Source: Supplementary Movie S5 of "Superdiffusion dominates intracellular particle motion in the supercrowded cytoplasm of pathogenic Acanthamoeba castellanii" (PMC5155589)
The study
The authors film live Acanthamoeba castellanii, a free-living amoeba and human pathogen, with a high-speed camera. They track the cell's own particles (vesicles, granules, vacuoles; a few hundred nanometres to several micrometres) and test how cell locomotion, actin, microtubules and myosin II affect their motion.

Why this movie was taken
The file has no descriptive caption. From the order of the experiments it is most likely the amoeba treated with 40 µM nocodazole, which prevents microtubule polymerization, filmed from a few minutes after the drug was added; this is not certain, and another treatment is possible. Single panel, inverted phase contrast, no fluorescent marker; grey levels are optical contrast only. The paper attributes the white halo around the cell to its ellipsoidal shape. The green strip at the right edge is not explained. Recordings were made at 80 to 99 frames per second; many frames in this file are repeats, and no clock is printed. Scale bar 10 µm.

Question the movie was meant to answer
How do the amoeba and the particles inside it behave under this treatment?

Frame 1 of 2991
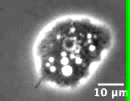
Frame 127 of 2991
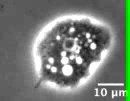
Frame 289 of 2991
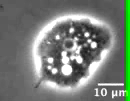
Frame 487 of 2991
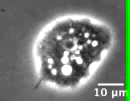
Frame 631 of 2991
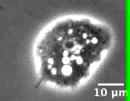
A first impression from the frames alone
The open vesicle network gathers into one compact mass beside the nucleus. Seen: early on, the vesicles beside and below the nucleus form loose chains and bridges with gaps (frames 1-1465). From about 1753 they pack together, and from about 2135 to the end most form one dense mass against the nucleus. Meanwhile the outer chain vacuole is left behind, and the lobe vacuole and the vacuole above the nucleus have moved inward. Known: in many animal cells, losing microtubules scatters perinuclear Golgi and lysosomal clusters, and Acanthamoeba has a juxtanuclear microtubule-organizing centre and Golgi. Inference: if this is the nocodazole cell, tighter packing is the opposite of that scattering. Actomyosin contraction, vesicle tethering, or surviving short microtubules at the organizing centre could cause it. The notes treat contacts one by one and do not report this trend.

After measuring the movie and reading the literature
Amoeba vesicles shuffle into a small clump
In the one amoeba filmed here, a few vesicles beside the nucleus end in a tight clump while a neighbouring vacuole moves away, without a cell-wide gathering at the nucleus, and the cell is probably actin-inhibited rather than microtubule-inhibited.

The first reader saw the vesicles beside the nucleus change from loose chains into one dense mass, and read it as the opposite of what microtubule loss does to perinuclear organelles.

What cannot be tested comes first. There is one cell, no z-stack, no label and no caption naming the drug, so cause is open. The test the reader proposed, a monotonic compaction of the network, came out against the claim.

Part of the picture is real, in 1 of 1 cell. From about frame 2100 a few small vesicles right of and below the nucleus sit in one lobed clump, where bridges and chains lay earlier. The radius of gyration of the brightest pixels falls from about 1.9 to 1.58 µm, and bright area in that small zone rises 7-22%. The outer chain vacuole is left behind, 7.05 to 8.65 µm from the nucleus, and the lobe vacuole ends about 1 µm closer.

But it is local. At a lower threshold the radius is flat (1.92 to 1.95 µm), so overlap in depth may add to the effect. Over the wider area, bright area within 4 µm of the nucleus falls and mean distance rises slightly; peak density is as high at frames 600-1300 as at the end.

The drug premise is also doubtful. By eye, S4 frame 1 is the cell of Fig. 8A, the nocodazole figure; S1 and S2 match the untreated and blebbistatin figures. S5 therefore most likely shows latrunculin A: its smooth rim hardly changes (1.4-1.6 grey levels, background about 1, S4 5.5-8, S1 26-40) while vesicles move, as the paper describes. This is inference; Fig. 7A is another cell.

None of the 4 other movies shows a sustained clump forming. The numbers are mixed: in S4 density near the nucleus falls (0.91 to 0.51), but mean distance falls too (6.08 to 5.65 µm), and the untreated S1 cell ends with slightly more bright area within 4 µm. Inward shifts are thus not specific to S5.

The best explanation is local rearrangement of a few vesicles by the continuing motion the paper reports, with some overlap. Directed clustering after actin loss stays possible but lacks positive evidence. The source paper, the nearest one opened, describes such motion and, in what was read, does not plot clustering; Figs 1, 3, 4, 6 and 9 were not opened. Eight searches found no report of this event. Only the time course of one clump is new. More cells per drug, a z-stack and tubulin and Golgi labels would settle it.

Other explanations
Probabilities are for each as the main cause, out of 100% with ordinary rearrangement (with or without overlap) at 75%.
1. Directed clustering along microtubules or tethering at the organizing centre (12%). For: brightest-pixel Rg falls about 16-19%, local bright area rises, and the clump lasts about 800 file frames. Against: no rise in bright area within 4 µm of the nucleus, flat Rg at >150. Untested: no marker.
2. Fusion of vesicles (6%). For: one smooth mass late. Against: it stays lobed and is drawn out again at frame 2991.
3. Actomyosin contraction (3%). Against: static outline, no cell-wide inward shift.
4. Nocodazole causing tighter packing, opposite to scattering (2%). Against: S5 is probably not that drug; S4, which matches the nocodazole figure, loses density near the nucleus, although its mean distance falls too.
5. Drift, focus or codec artefact alone (2%). Against: shift within 0.2 px.
Overlap along the optical axis is a contributor that cannot be measured here: saturation and threshold dependence speak for it, visible in-plane shortening of bridges against it as the only cause (a check montage).

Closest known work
PMC5155589 (opened; source paper, nearest known): same preparation; undirected, persistent vesicle motion under latrunculin A and nocodazole. It does not plot clustering. What is left as new is only the time course of one clump in one cell. It cites Baumann and Murphy for colchicine stopping mitochondria and small particles in A. castellanii (original not opened).
PMC7737607 (opened only at "nocodazole" and "latrunculin", no match; abstract seen): minus-end motors place late endosomes near the nucleus in animal cells; a possible mechanism in another organism.
PMC6541019 (abstract opening only): actin loss in Chlamydomonas gives accumulation of Golgi-adjacent vesicles by electron microscopy; similar theme, different organism and vesicle size.
PMC3246457 (abstract opening only): Golgi reorganization in muscle cells despite nocodazole; different organelle and cell type.
No paper on this event was found in 8 searches.

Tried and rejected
The first nucleus track started on the wrong object and was discarded. The first window metric included the outer vacuole and jumped at the window edge; kept only as a sensitivity check. Tracks of small vesicles merged on bright neighbours; only the isolated lobe vacuole is used from it. Replaced by a 7 µm all-vesicle metric and a clump-only metric at three thresholds. The zone and thresholds of a check were chosen after seeing the frames. The figure matches were made by eye; figure files are not in the sandbox. Real time could not be established. The earlier draft counted nine searches; there were eight.

